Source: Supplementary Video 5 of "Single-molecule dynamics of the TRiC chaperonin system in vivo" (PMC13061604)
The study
The authors track single molecules in living human U-2 OS cells to examine how the chaperonin TRiC and its co-chaperone prefoldin interact with proteins during and after their synthesis, using actin as a client protein.

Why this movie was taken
It belongs to the post-translational experiments with wild-type actin. Magenta is TRiC, tagged with HaloTag on its CCT4 subunit and sparsely labelled with JF646 dye (about 3% of molecules), so that spots can be followed singly. Green is a GFP-tagged single-chain antibody that binds a SunTag peptide array at the C-terminal end of actin; an Xbp1u+ arrest sequence tethers the actin to the ribosome to slow its diffusion. The antibody construct carries a nuclear localisation signal, so green is not only actin. Single panel, both colours recorded simultaneously by TIRF microscopy with 50 ms exposures; printed clock runs from 0 to 5 s. Scale bar 5 µm.

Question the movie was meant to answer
How do individual TRiC and actin spots behave relative to each other in the cytosol, and do any stay or move together, and for how long?

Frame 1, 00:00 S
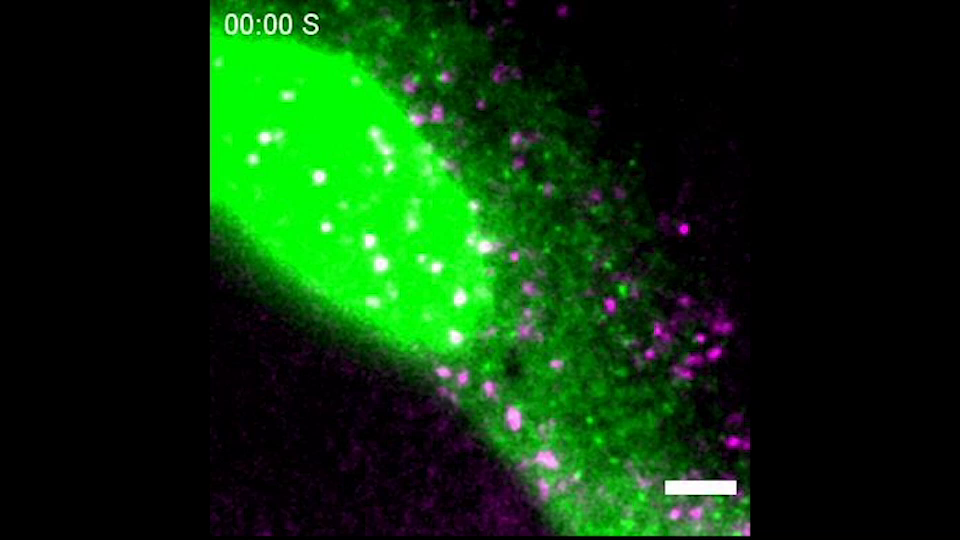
TRiC is a roughly 1 MDa, double-ring chaperonin that uses ATP to close its chamber around unfolded proteins. Actin depends on it to reach its native fold, and prefoldin commonly delivers actin to it. Here the actin chain has emerged from the ribosome but stays tethered by the Xbp1u+ arrest sequence, so the large, slow ribosome keeps it trackable while TRiC can sample it. The test is whether TRiC only brushes past or stays and moves with actin, as a bound chaperonin would.

At the start, the nucleus is packed with antibody imported through its localisation signal, so TRiC spots over it look double-labelled without showing binding to actin. In the cytosol, free antibody probably makes much of the haze, and the few small puncta rising above it are the likely tethered actins. TRiC is scattered through the cytosol and out into the antibody-poor cell edge, mostly apart from these puncta: the brightest actin candidate lies over 1 µm from its nearest prominent TRiC, too far for a complex. Some TRiC spots are elongated, perhaps from movement during the exposure or from neighbours overlapping. With only about 3% of TRiC labelled, an actin that looks alone may still hold an unlabelled chaperonin. One frame cannot separate binding from chance overlap.

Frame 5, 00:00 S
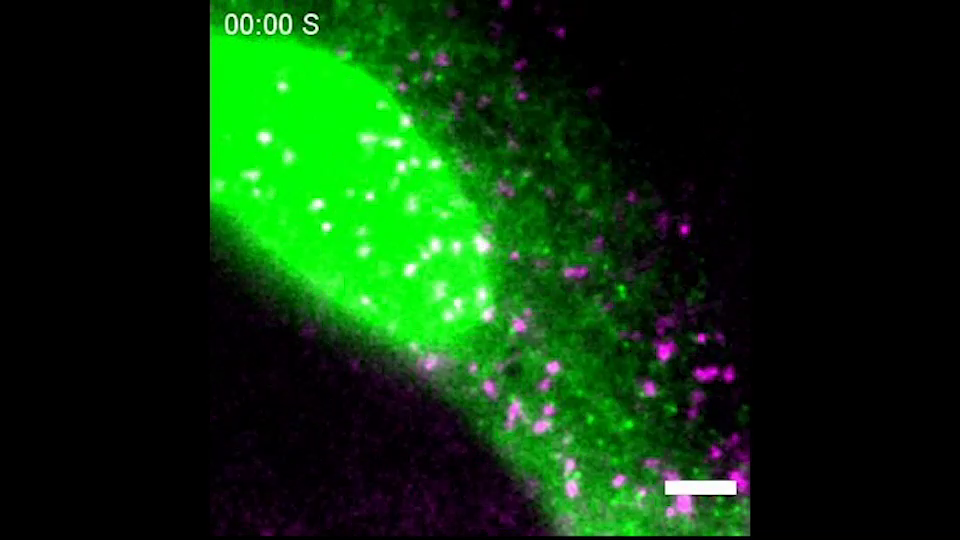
Most TRiC is roaming freely and a minority is held still, while the best actin candidate barely moves. The clock has not ticked over, but three 50 ms exposures have passed, about 0.15 s. In that time most TRiC spots in the cytosol and over the nucleus change position so much that I cannot match them one to one, as expected for a chaperonin diffusing about a micrometre or more.

The brightest actin candidate stays within a few tenths of a micrometre, which fits a chain anchored to a ribosome. The TRiC nearest it does not remain there, so this pair shows no shared movement.

A few TRiC spots do hold their place, including one at the antibody-poor cell edge and another among the mobile spots nearby. Neither carries a clear actin punctum, so stillness alone does not show actin binding: they could be held by unlabelled clients or other structures, or be dye stuck to the glass.

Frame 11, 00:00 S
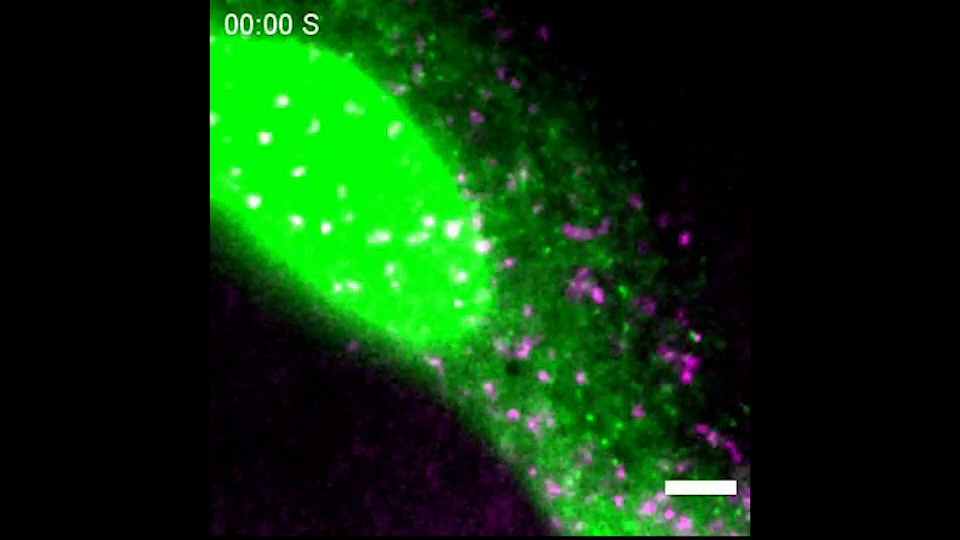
A probable TRiC–actin encounter now appears near the thin cell edge. A TRiC spot was already there at the start of the interval. An actin punctum then becomes clear beside it, with TRiC stretched to one side, and the two close into a compact overlapping spot that is still present now. The pair stays within roughly half a micrometre over several consecutive exposures, a few tenths of a second, while neighbouring TRiC spots rearrange. That is longer than a freely diffusing chaperonin should linger by chance, so TRiC is probably holding the tethered chain, though a second TRiC could have replaced the first. Because the pair hardly travels, co-movement is still untested.

The brightest actin candidate and a few dimmer puncta farther inside the cell also hold their places, without lasting labelled TRiC. Unlabelled TRiC could still be bound there. The isolated TRiC at the antibody-poor edge moves only slightly and still lacks clear actin, so confinement alone remains a poor sign of actin binding.

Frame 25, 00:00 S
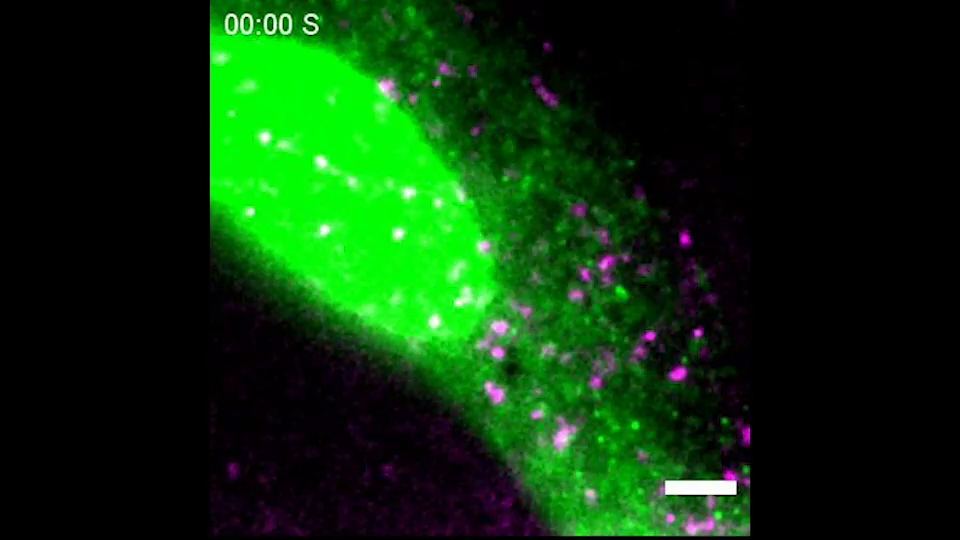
The probable TRiC–actin pair near the thin cell edge outlasts this longer interval, which strengthens the case for binding. TRiC stays within about 0.3 µm of one spot while neighbours come and go, and an actin signal repeatedly overlaps or sits beside it. In the current frame TRiC remains but actin is barely visible there. If actin had been released, TRiC should probably have diffused off, so the punctum may simply have bleached or moved out of the thin illuminated layer. The pair hardly travels, so shared movement is still unproven.

A second TRiC has meanwhile switched from roaming to held: it appears a few micrometres farther into the cell early in the interval and then holds its place to the end, without a clear actin punctum. It probably caught an unlabelled client or another structure.

The brightest actin candidate briefly stretches and becomes compact again in nearly the same place, consistent with ribosome tethering, and still gains no lasting labelled TRiC.

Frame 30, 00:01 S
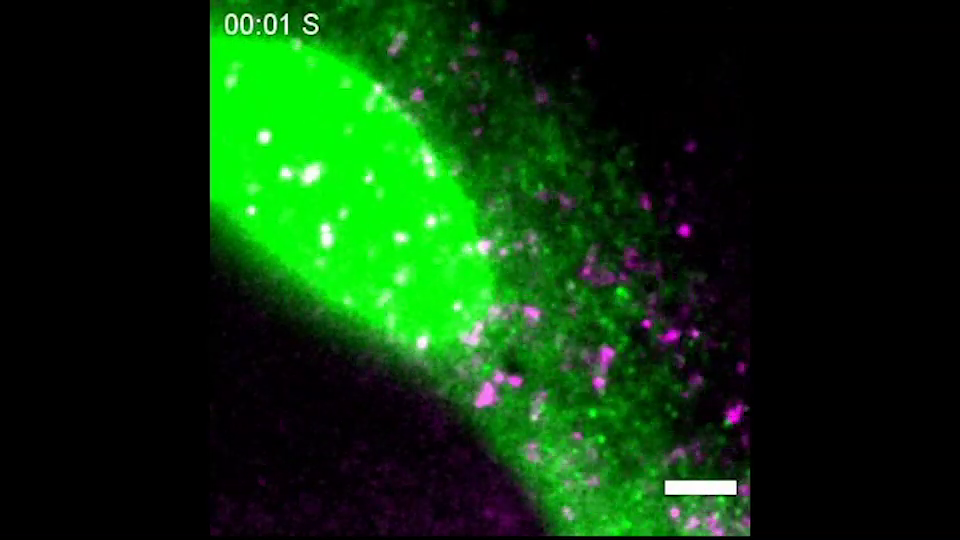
The probable TRiC–actin pair persists here, but its actin is now weak. Over roughly 0.2 s this TRiC moves no more than about 0.2 µm while neighbouring TRiC smears past. A faint actin signal coincides with it in every exposure, at roughly 40% of its earlier peak yet still above what TRiC usually shows in similarly dim cytosol. Bleaching or defocus of a chain that is still bound would explain this most simply, though release to another anchor is not excluded.

The second held TRiC, a few micrometres farther into the cell, creeps steadily about 0.8 µm in one direction. "Held in place" was therefore too strong: it is probably riding something large and slow, such as an unlabelled client on a ribosome, though diffusion could produce so short a run.

The brightest actin candidate stays put, still without lasting labelled TRiC. Nearer the cell edge, another persistent actin punctum now has a bright TRiC beside it, within about 1 µm. That is proximity, not yet binding.

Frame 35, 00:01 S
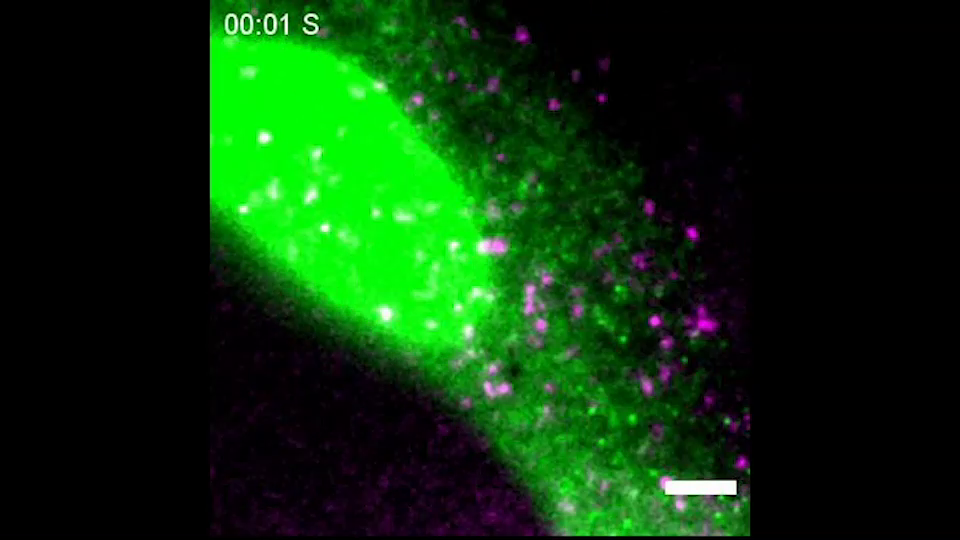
TRiC now makes its clearest brief visit to actin. The brightest cytosolic actin punctum at the start of this interval had only loose, smeared TRiC nearby. Within one exposure, a TRiC lands on it and the two form a compact double-labelled spot. They overlap for two exposures; in the third the TRiC stretches and slides about half a micrometre aside, a contact of roughly 0.15 s. In the current frame actin sits alone, about as bright as before the visit and in the same place. Because actin outlasts TRiC undiminished, the chaperonin probably sampled the tethered chain and let go without releasing it from its anchor. TRiC bleaching, or a chance pass slowed by crowding, could look similar, and the overlap is too still to test shared movement.

The creeping TRiC advances roughly another half micrometre toward the cell edge before pausing, still without a clear actin punctum. At the earlier probable pair, TRiC holds into this interval and then fades, with another bright TRiC appearing beside it. TRiC had kept that site for about 1.2 s, and an actin signal was with it for about 1 s of that.

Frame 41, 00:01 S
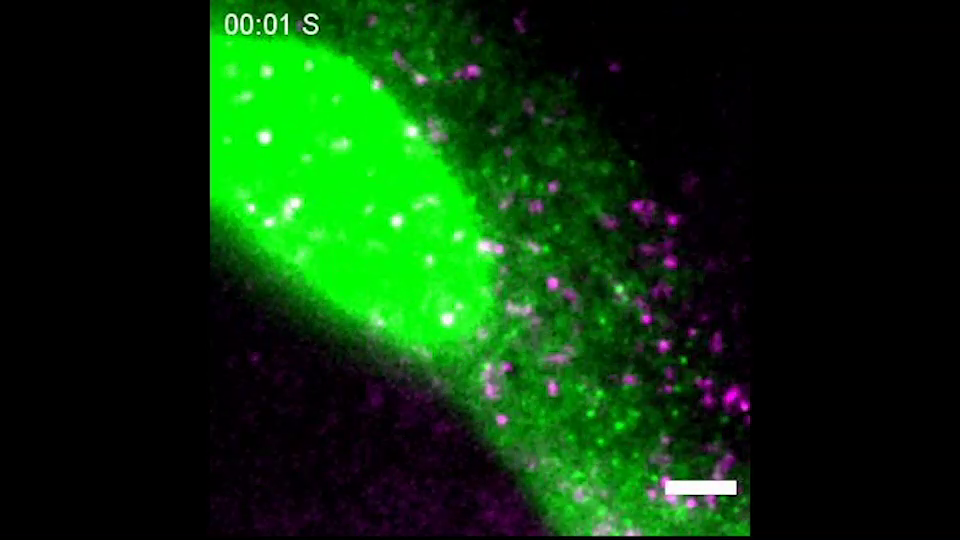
TRiC meets tethered actin only fleetingly over this roughly 0.3 s, which fits brief sampling or chance crossings better than a stable complex. In the actin-rich cytosol below the nucleus, one TRiC overlaps the edge of a persistent actin punctum for a single exposure. By the next exposure it has gone, while actin remains within about 0.2 µm of its original place. That is shorter than the earlier three- or four-exposure visit and gives little evidence of binding.

Closer to the cell edge, another actin punctum stays anchored throughout and turns pale only in the current frame, as if a TRiC has just arrived. Whether it stays must be seen next.

Meanwhile, a compact TRiC in the thin cytosol drifts less than 1 µm, mostly back toward the nucleus, without actin of its own. It is probably slowed by an unlabelled client or structure. Other TRiCs hold still over the nucleus and at its margin, but antibody there is too bright to reveal any actin.

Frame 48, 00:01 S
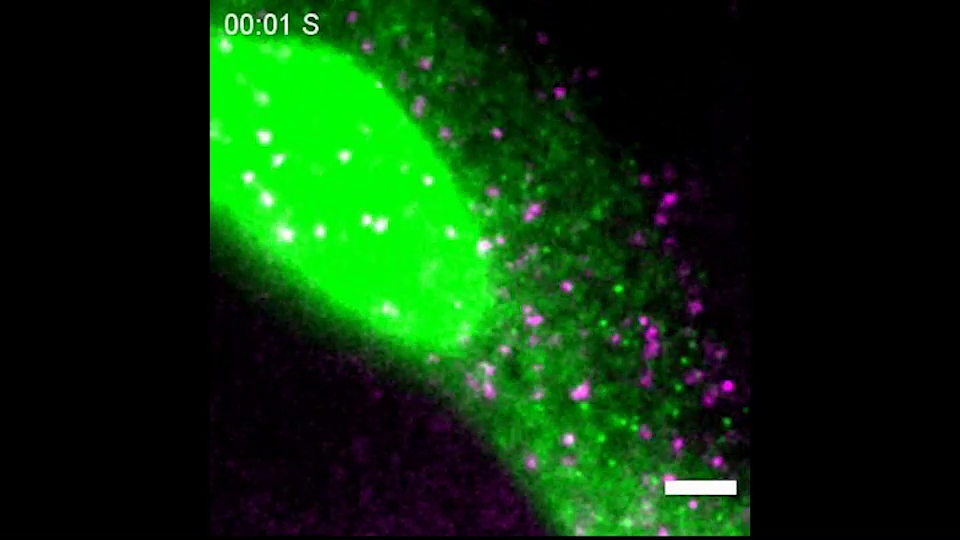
TRiC's apparent arrival on the anchored actin near the cell edge proves to be a passing contact. By the next new exposure the pale overlap has gone, and the actin punctum is again alone. It stays within about 0.2 µm for the rest of this roughly 0.3 s, with no labelled TRiC settling on it. Actin therefore stayed tethered while TRiC either sampled it for 50 ms or so or simply crossed its path. A second actin punctum, farther out, is likewise approached by a TRiC for one exposure and then left.

A compact TRiC in the same thin cytosol behaves quite differently: it holds within about 0.3 µm throughout while its neighbours rearrange, yet no actin punctum sits on it. It is probably bound to an unlabelled client or structure. By the current frame other TRiCs line up beside it, so its identity will soon be harder to follow.

The TRiC at the nuclear margin also stays held, while many over the nucleus redistribute. Again, the longest holds lack visible actin, and no pair travels together.

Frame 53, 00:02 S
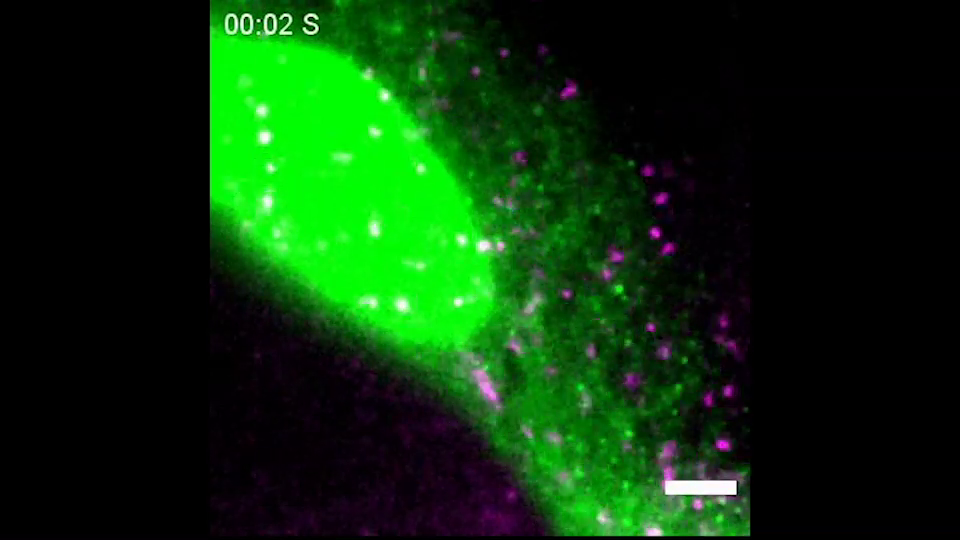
TRiC keeps changing partners and positions over these roughly 0.2 s, while tethered actin mostly stays put. In the actin-rich cytosol, a bright TRiC overlaps a site for two exposures. A faint actin punctum is then visible there, with what is probably the same TRiC about a micrometre away. That TRiC lingers nearby but does not settle, so it either sampled the chain or only hid it in passing. Another TRiC–actin overlap nearer the edge is clear for only one exposure. The brightest actin candidate remains anchored without labelled TRiC.

The compact TRiC in the thin cytosol can no longer be followed among its neighbours, so the end of its hold is unknown. Those at the nuclear margin and at the cell edge do stay held, the latter still without actin.

Beside the nuclear tip, TRiC signal stretches into a roughly 3 µm streak. That is probably too far for one megadalton complex to diffuse in 50 ms, so several neighbours probably overlap.

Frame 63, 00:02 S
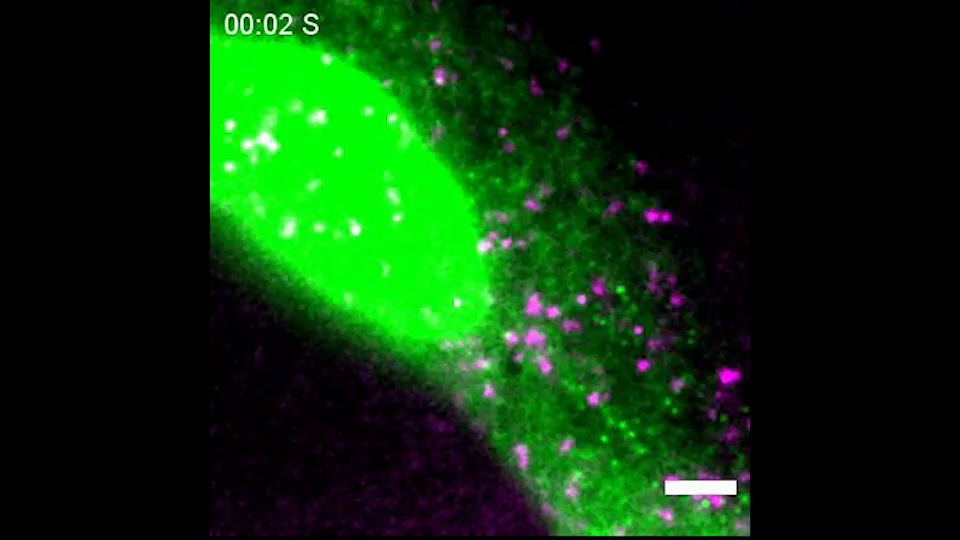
TRiC now settles on a tethered actin and stays. In the dim cytosol a few micrometres from the nuclear margin, a faint actin punctum had long kept its site. Early in this roughly 0.4 s a TRiC arrives on it, and the two remain within about 0.3 µm for seven exposures, including the current frame, while neighbouring TRiC comes and goes. A freely diffusing chaperonin should have left sooner, so TRiC is probably holding the chain, although an unlabelled structure beside the actin could be holding it instead.

Other TRiCs are held without visible actin. One in the thin cytosol drifts about 0.8 µm toward the nucleus, mostly early, then nearly stops, and one at the antibody-poor edge settles partway through. They are probably bound to unlabelled clients or other slow structures, so holding is not specific to the tagged chains.

Elsewhere contacts stay brief. TRiC overlaps an anchored actin near the nuclear tip for two exposures, and touches the side of the brightest candidate before moving over a micrometre away. Several TRiCs gather off the nuclear tip by the end, shifting between exposures, as loosely crowded mobile molecules would.

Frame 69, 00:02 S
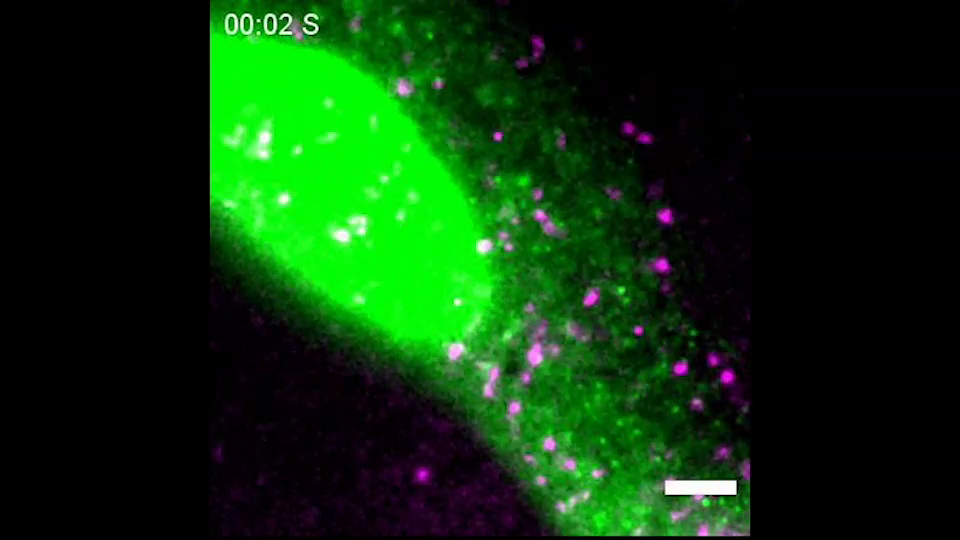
TRiC keeps its hold on the tethered actin in the cytosol beside the nucleus. The two stay together through this roughly 0.3 s, within about 0.1 µm in most exposures and about 0.3 µm in the current frame, taking the association to roughly 0.6 s. That is several times longer than the brief visits seen elsewhere, and supports binding over chance crossing.

An equally still TRiC in the thin cytosol lacks clear actin, however. It stays within about 0.1 µm of its site while its neighbours rearrange, and is probably the one that had drifted and nearly stopped. Such stillness fits an unlabelled client on something immobile, or attachment to the glass. A bright spot that appears beyond the antibody-filled cell border and then stays fixed supports that caution: it may be stuck dye, or TRiC in an unlabelled neighbouring cell.

The brightest actin candidate keeps its anchor, with no TRiC settling on it. The actin puncta farther below also hold position, then dim in the current frame, probably through defocus or bleaching.

TRiC signal off the nuclear tip persists within about 1 µm, though molecules could be exchanging there, and no distinct actin punctum marks its core.

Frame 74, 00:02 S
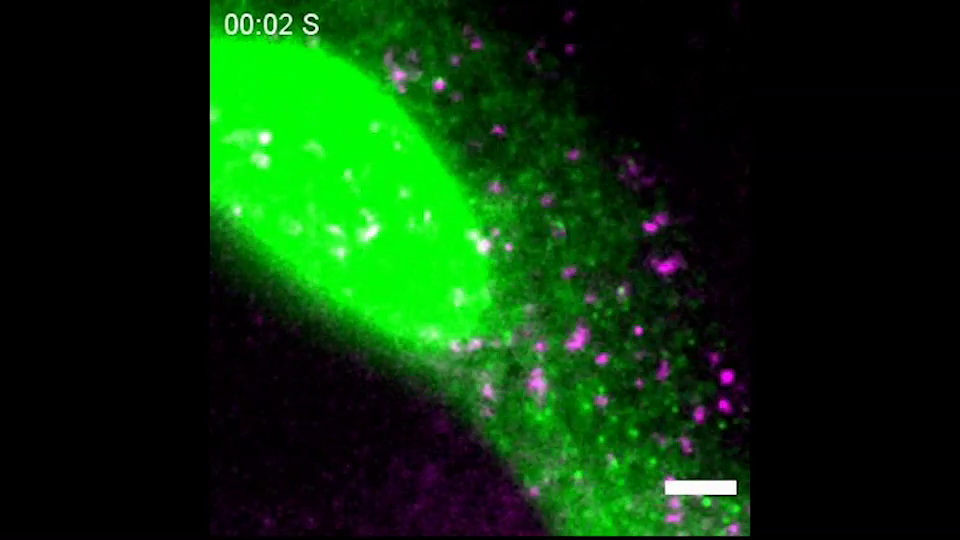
A labelled TRiC has probably just reached the brightest actin candidate, which had stayed anchored and unaccompanied through this roughly quarter of a second. Only in the current frame does actin turn pale, with TRiC overlapping one side. Earlier contacts like this often lasted a single exposure, so binding depends on whether TRiC stays.

The TRiC–actin pair in the cytosol beside the nucleus shows what staying looks like. TRiC remains compact with actin at its flank, about 0.3 µm away, in every exposure, so the pair has now lasted about 0.8 s. The offset is larger than a chaperonin, so TRiC may be held by something next to the chain rather than by the chain itself.

The TRiCs in the thin cytosol and at the antibody-poor edge still hold within about 0.2 µm, without clear actin. Near the nuclear tip, the TRiC cluster's core shifts nearly 2 µm outward as its shape and brightness change, so molecules are probably exchanging.

The actin puncta farther below brighten again in the same places, so their earlier dimming was probably defocus rather than bleaching. The fixed spot beyond the cell border fades, then vanishes, probably by bleaching, a reminder that lost signal need not mean release.

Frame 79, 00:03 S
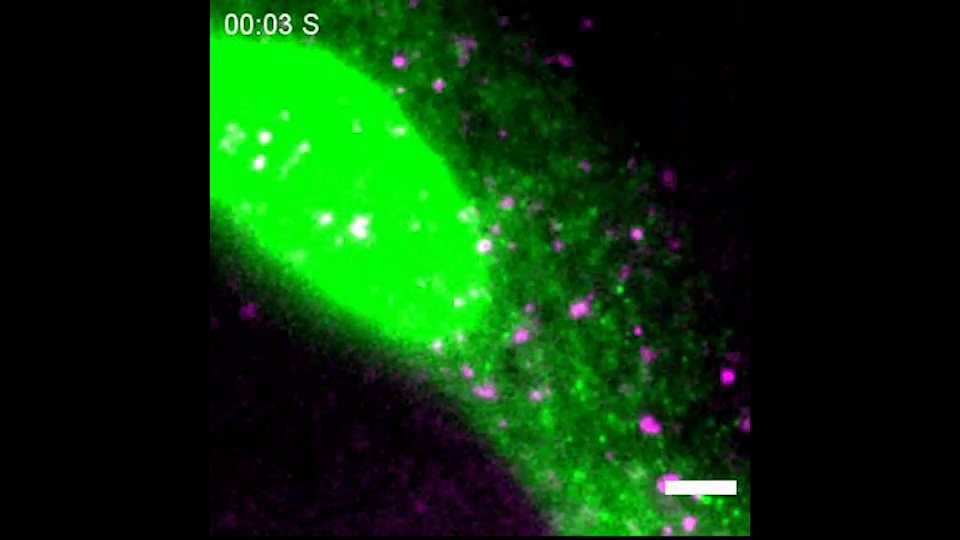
TRiC does not stay with the brightest actin candidate, so the overlap I flagged was at most a very brief visit. By the next exposure actin is again distinct and the nearest labelled TRiCs lie over 1 µm away. A pale fringe of TRiC returns once, then a TRiC, perhaps the same one, sits about 1 µm away through the end. Actin stays within about 0.2 µm, as ribosome tethering predicts. This fits weak, repeated sampling of the chain, but chance crossings by a nearby TRiC would look the same.

The TRiC–actin pair in the cytosol beside the nucleus, by contrast, holds through this roughly quarter of a second with its offset of about 0.3 µm unchanged. It has now lasted about 1 s, far beyond a chance pass.

Two actin puncta farther below keep their sites, with no labelled TRiC settling on them. TRiCs in the thin cytosol, at the antibody-poor edge and at the nuclear margin remain held. Where antibody is low enough to judge, these carry no clear actin punctum, so they probably reflect unlabelled clients, other structures or stuck dye.

